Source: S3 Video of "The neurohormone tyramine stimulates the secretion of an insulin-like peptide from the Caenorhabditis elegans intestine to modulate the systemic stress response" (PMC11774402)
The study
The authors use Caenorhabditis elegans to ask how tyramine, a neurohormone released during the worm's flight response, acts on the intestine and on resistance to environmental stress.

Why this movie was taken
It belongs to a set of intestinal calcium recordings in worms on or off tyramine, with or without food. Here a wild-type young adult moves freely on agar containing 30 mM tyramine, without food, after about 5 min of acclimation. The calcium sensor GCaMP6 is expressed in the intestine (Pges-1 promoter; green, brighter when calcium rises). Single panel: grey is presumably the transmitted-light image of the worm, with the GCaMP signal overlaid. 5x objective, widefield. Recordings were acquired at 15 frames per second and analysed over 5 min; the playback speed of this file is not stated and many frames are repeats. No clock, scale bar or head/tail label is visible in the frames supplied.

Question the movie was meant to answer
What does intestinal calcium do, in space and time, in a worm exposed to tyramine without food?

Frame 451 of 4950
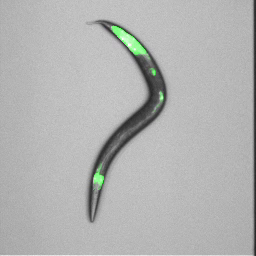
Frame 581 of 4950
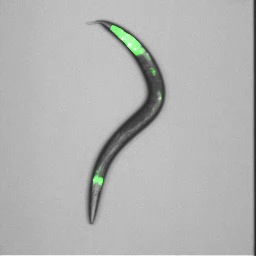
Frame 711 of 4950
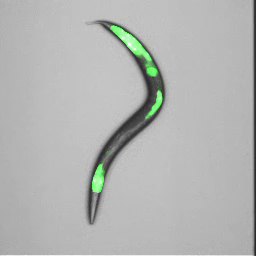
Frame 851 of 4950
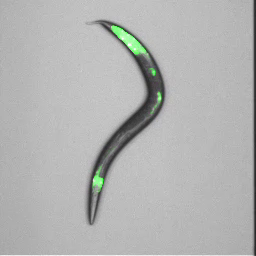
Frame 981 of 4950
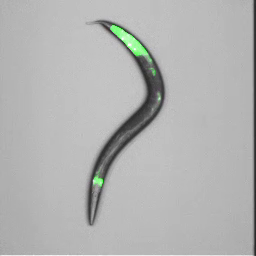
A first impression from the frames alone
Period-adding: one small posterior pulse per full wave becomes two, and the wave interval lengthens by about one pulse. Seen: the kymograph shows one short, one-sided pulse before each full wave early on (small pulses near 498, 894, 1282, 1690), then two before each later wave (near 2098 and 2200, 2575 and 2700, 3065 and 3180, 3600 and 3710, 4150 and 4258, 4677 and 4793). Full-wave spacing steps from about 400 to about 490 frames when the second pulse appears, then drifts to about 550. Within a cycle the second pulse reaches farther than the first, and the third passes. Inference: this resembles mixed-mode oscillation or a change from 2:1 to 3:1 block between a fast posterior pacemaker and a slower-recovering gut ahead. The known fed rhythm is usually described as one wave per pacemaker cycle. The stepwise slowing suggests that wave frequency here is set by how many pulses fail, and not only by pacemaker speed. Tyramine as the cause is untested.

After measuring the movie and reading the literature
Gut calcium waves skip beats, then skip more
In one unfed worm on tyramine, one small calcium pulse from the rear gut stalled before each of the first four full-gut waves and two before each of the next five, while the waves came more slowly; the cause was not tested.

What failed comes first. The idea that wave timing is set by the number of failed pulses did not hold up: in the tyra-3 movie the stalled count varies while wave interval hardly follows it, and in this worm the interval kept growing with the count fixed at two. Raw traces from many worms, an unfed worm without tyramine, and changes to ITR-1 or SERCA could not be examined.

The pattern itself is there. Nine full calcium waves cross the gut, at intervals rising from 26.4 to 37.2 s. One small rear pulse stalls before 4 of the first 4 waves, and two before 5 of the next 5. None of the 16 small pulses ignites the mid-gut. In two-pulse cycles the second is stronger in 6 of 6 and reaches farther in 5 of 6. The single pulse grew over all four early cycles (12 to 34 grey levels), but the second pulse shows no such growth afterwards.

Body shift is too small to make these pulses. They are not simply an overlay effect either, but the weak first pulses after the switch are fragile: a plain green-channel mean over a wide box finds 2 of 6, against 6 of 6 in the narrower ring trace. A still weaker pulse in early cycles could be hidden.

The likeliest reading, inferred, is a fast rear rhythm meeting a gut that recovers slowly after each wave. The tail flicker stays at 5.4-6.6 s while waves slow by 41%. But the step is 4.8 s, shorter than the 7.8-9 s between ring pulses; a further 4.8 s comes with no added pulse; and ratios to the tail beat are not whole numbers. A wave clock slowing by itself remains a real rival.

Stalled pulses recur in 1 of 4 other movies, the tyra-3 one (7 of 7 cycles), so they do not need TYRA-3. The fed, tyramine-free movie and the itr-1 movie lack them beyond the tail tip. The one-to-two switch recurs in none.

Fig 5B, Fig 5D and S8 already plot ripples between full waves, and S7 shows single fed waves. The passages read give no pulse count. PMC2409367, citing Nehrke 2008, already describes a possible faster pacemaker with suppressed intermediate events, and found mostly continuous variability. Nehrke was not opened. What is left is one clear, direct example with one switch. Counting pulses per wave in the deposited recordings would test whether it is general.

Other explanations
1. Two loosely coupled oscillators (about 25%): the wave clock slows by itself and more ripples fit between waves. For: interval drifts with count fixed; in S4 counts and interval are hardly linked (0.07 and 0.39 at two positions, worked out by hand). Against: the second pulse is stronger in 6 of 6 cycles and a third pulse runs into the wave in the 3 waves where it is resolved.

2. Mixed-mode oscillation: post-wave reset and build-up to threshold in one medium (about 15%, not separable here from block). For: deep tail trough after 9 of 9 waves, growth in 4 of 4 early cycles. Against: no growth of the second pulse after the switch.

3. Overlay threshold (about 5%): pulses are real at several cut-offs, but the count of two leans on weak first pulses, only 2 of 6 found in the green-channel mean of the wide box. A hidden weak pulse in early cycles is not excluded.

4. Movement or posture (under 5%): shifts are small and slow, not pulse-like.

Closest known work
Nearest opened: PMC2409367 (TRPM channels and defecation rhythm, 2008; passages). Same: it raises the idea that the defecation period reflects a faster pacemaker of about 15 s with intermediate calcium events suppressed, citing Nehrke 2008. Different: defecation periods, not stalled waves; it looked for pulse-locked variability and found mostly continuous spread, which also counts against quantised intervals here.

Left as new: in one worm, stalled pulses seen directly, with one-then-two per wave, growth before the switch and graded reach.

Nehrke, Denton and Mowrey 2008 (Am J Physiol Cell Physiol): not found, not opened; likely the true closest prior and may already show suppressed events.

PMC4657007 (passages opened): summarises failed or misdirected waves in inx-16 and ectopic waves in egl-8 mutants; no count per wave.

PMC9374441 (passages opened): posterior-cell traces and flr-1 arrhythmia; cites prematurely ended waves; no n-to-1 pattern in what I read.

PMC11774402 (source, opened): plots ripples with rhythmic waves; no ratio.

PMC4740389 (abstract in search only): weakly coupled pacemaker model of small intestine.

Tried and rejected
Whole-number locking to the tail beat: ratios 4.2 to 5.9, and troughs per cycle vary 3-6. Tail autocorrelation: dominated by wave period and post-wave trough. Lengthening tail-to-ring delay (Wenckebach-like): hinted in some late cycles, but saturation and 0.6 s sampling prevent pairing. Interval against count in S4: almost no link. Matching to Fig 5D worm 18: wave times differ. Registration barely changed the kymograph. S1 tracking flips head-tail near 211 s and was corrected; its s 45-55 trace is noisy. One script only loaded libraries. No tool calls remained at the final check, so nothing new was run for it.

